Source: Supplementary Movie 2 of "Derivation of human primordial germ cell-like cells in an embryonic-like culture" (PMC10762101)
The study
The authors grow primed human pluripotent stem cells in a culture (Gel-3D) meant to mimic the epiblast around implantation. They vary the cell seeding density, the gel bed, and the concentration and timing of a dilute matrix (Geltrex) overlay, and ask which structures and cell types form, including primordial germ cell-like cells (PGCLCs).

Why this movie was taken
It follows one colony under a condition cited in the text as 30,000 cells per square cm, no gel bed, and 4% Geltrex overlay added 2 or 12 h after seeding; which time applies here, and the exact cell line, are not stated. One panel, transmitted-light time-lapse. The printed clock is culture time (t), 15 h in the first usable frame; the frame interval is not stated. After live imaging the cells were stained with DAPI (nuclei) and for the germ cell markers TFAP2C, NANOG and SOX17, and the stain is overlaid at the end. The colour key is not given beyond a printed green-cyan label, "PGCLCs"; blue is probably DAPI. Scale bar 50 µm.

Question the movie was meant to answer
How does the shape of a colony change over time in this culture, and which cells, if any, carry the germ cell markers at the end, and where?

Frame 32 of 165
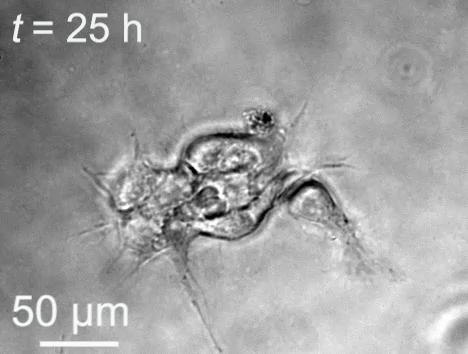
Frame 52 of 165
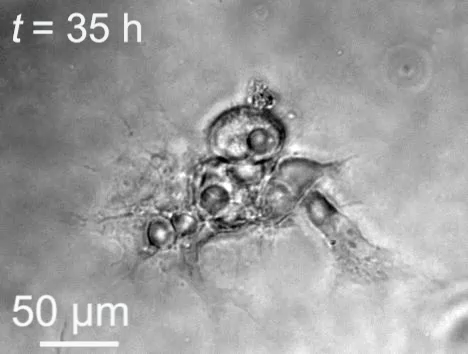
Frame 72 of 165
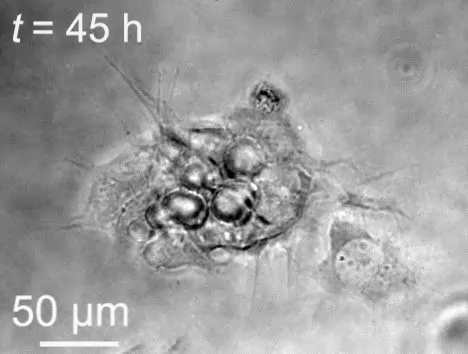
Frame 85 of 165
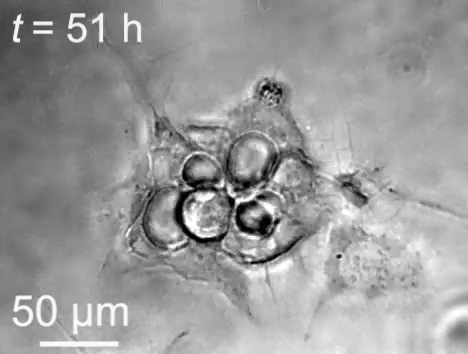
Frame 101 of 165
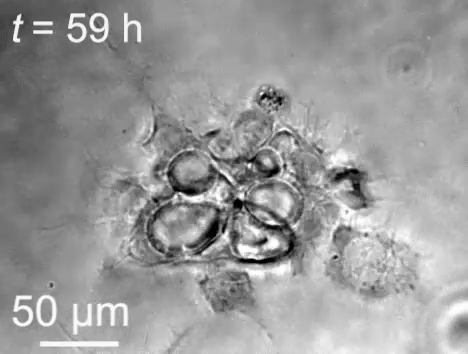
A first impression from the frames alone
The germ cell-like pair comes from a cell that took about 50 h to divide. Seen: the outlier is born at the 17-18 h division, stays a single separate cell in every view, and next rounds and divides at 67-68 h. Its two daughters show no further division by 90 h. At the end, labelled nuclei lie where the daughters were. Known: primed human pluripotent cells usually cycle in about a day or less, so an interval near 50 h is unusually long. Inference: leaving the colony, or an early fate change, may have slowed its cycle before the germ cell-like label was assayed. Low contact, substrate spreading or imaging stress could also slow it. The notes record both divisions but not the interval.

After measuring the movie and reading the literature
Germ cell-like pair born after 50-hour wait
In one movie, one human stem cell beside its colony went about 50 hours between divisions before producing two daughters that end up labelled as germ cell-like, but one unlabelled neighbour also went at least 37 hours without dividing, so the slow cycle is not shown to be tied to germ cell fate.

First, the limits. The test that the interpretation needs, cycle lengths of labelled against unlabelled cells, cannot be run: one complete cycle is readable, and the markers were read once, at the end. The nearest available comparison, one separate unlabelled cell, went against a fate-specific slowing.

The observation itself holds, for one cell in one movie. A large flat cell at the right edge of the colony divides at about 17.5 h, leaving one daughter beside the colony and one within it. The outside daughter stretches, flattens and sits as a single spread cell with one large nucleus until it rounds at 67-67.5 h and is two cells at 68 h. At two frames per hour, 100 frames are 50 h. A rim-darkness measure rises at both divisions and stays near zero from f53 to f115; before f53 the images carry the argument. The daughters do not visibly divide in the remaining 23 h, and two green nuclei lie over them in the final stain. They are two of six labelled nuclei.

Is 50 h special? Against the usual cycle of a primed human pluripotent cell, about a day or less (established knowledge), it is long. Within this movie it is less remarkable. The unlabelled cell below the colony stays undivided for at least 37 h. By-eye counts, 7-10 cells at 23 h and about 21 nuclei at the end, imply a net doubling time of about 42-63 h, ignoring death. On the other side, some colony cells seem faster: about 25.5 h at the left edge and possibly 17.5 h at the top, with uncertain identity.

The best reading is ordinary: spread, poorly contacted, differentiating cells cycle slowly (inference). Earlier work reports longer cycles and larger areas at low density and on early differentiation (PMC4585647), and cells under BMP4 that enlarge, leave the colony and lengthen their cycles (PMC7487786). Germ cell commitment or imaging stress remain possible causes; none was tested.

The source paper does not report this interval in what I read. Its Supplementary Fig. 11 finds that after 48 h every division yielding a germ cell-like cell yields two. The division at 67.5 h fits, and by the authors' logic its mother was already committed; when that happened cannot be seen. What is new is one number for one cell. A live fate reporter with a cell cycle sensor, comparing isolated labelled and unlabelled cells, would decide whether it means anything.

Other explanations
1. Early germ cell commitment itself slowed the cycle (about 12%). For: both daughters are labelled, and the paper places commitment before 48 h. Against: the one separate unlabelled cell is also slow; when this cell gained the markers is unknown; the paper plots about 25 divisions per experiment giving two hPGCLCs at 48-72 h, so such cells do divide.
2. Imaging or culture stress slowed everything (about 20%). For: slow net colony growth. Against: colony cells keep dividing and lumens expand. No unimaged control exists, so this was not tested.
3. Missed division or cell exchange (about 3%). Against: complete frame-by-frame view, one nucleus, persistent particle.
4. Wrong match between daughters and labelled nuclei (about 5%). Against: lumens and both cell bodies register. For: there is a gap between the last live frame and the stain, and the cells retracted.

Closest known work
Nearest: PMC10762101 (source, opened): same culture; symmetric two-hPGCLC divisions after 48 h; no interval for single cells. 
PMC4585647 (opened, passages): time-lapse of human pluripotent cells; low density and early differentiation go with enlarged area and longer cycles; no germ cell fate.
PMC7487786 (opened, passages): its introduction states that cells under BMP4 enlarge, move away from the colony and lengthen cycles; no germ cell fate.
PMC6782112 (abstract only): G1 length biases human embryonic stem cells towards neuroectoderm or mesendoderm.
PMC13560305 (abstract only): a less proliferative subset of established hPGCLCs; later stage.
Left as new: one measured interval, 50 h, for one mother of two labelled cells.

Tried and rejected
Missed division between 20 and 66 h: rejected by images, and by the rim trace from f53 on. Third daughter at f157-164: rejected, no nucleus in the stain. Repeated or dropped frames: none found. Sister as a clean control: tried, identity inside the colony ambiguous. Movie 1 as control: no stain or comparable cell. Not run: automated counting of colony mitoses (lumen edges resemble rounded cells). Cannot be run here: live fate or cell cycle reporter, unimaged control, labelled versus unlabelled cycle lengths.

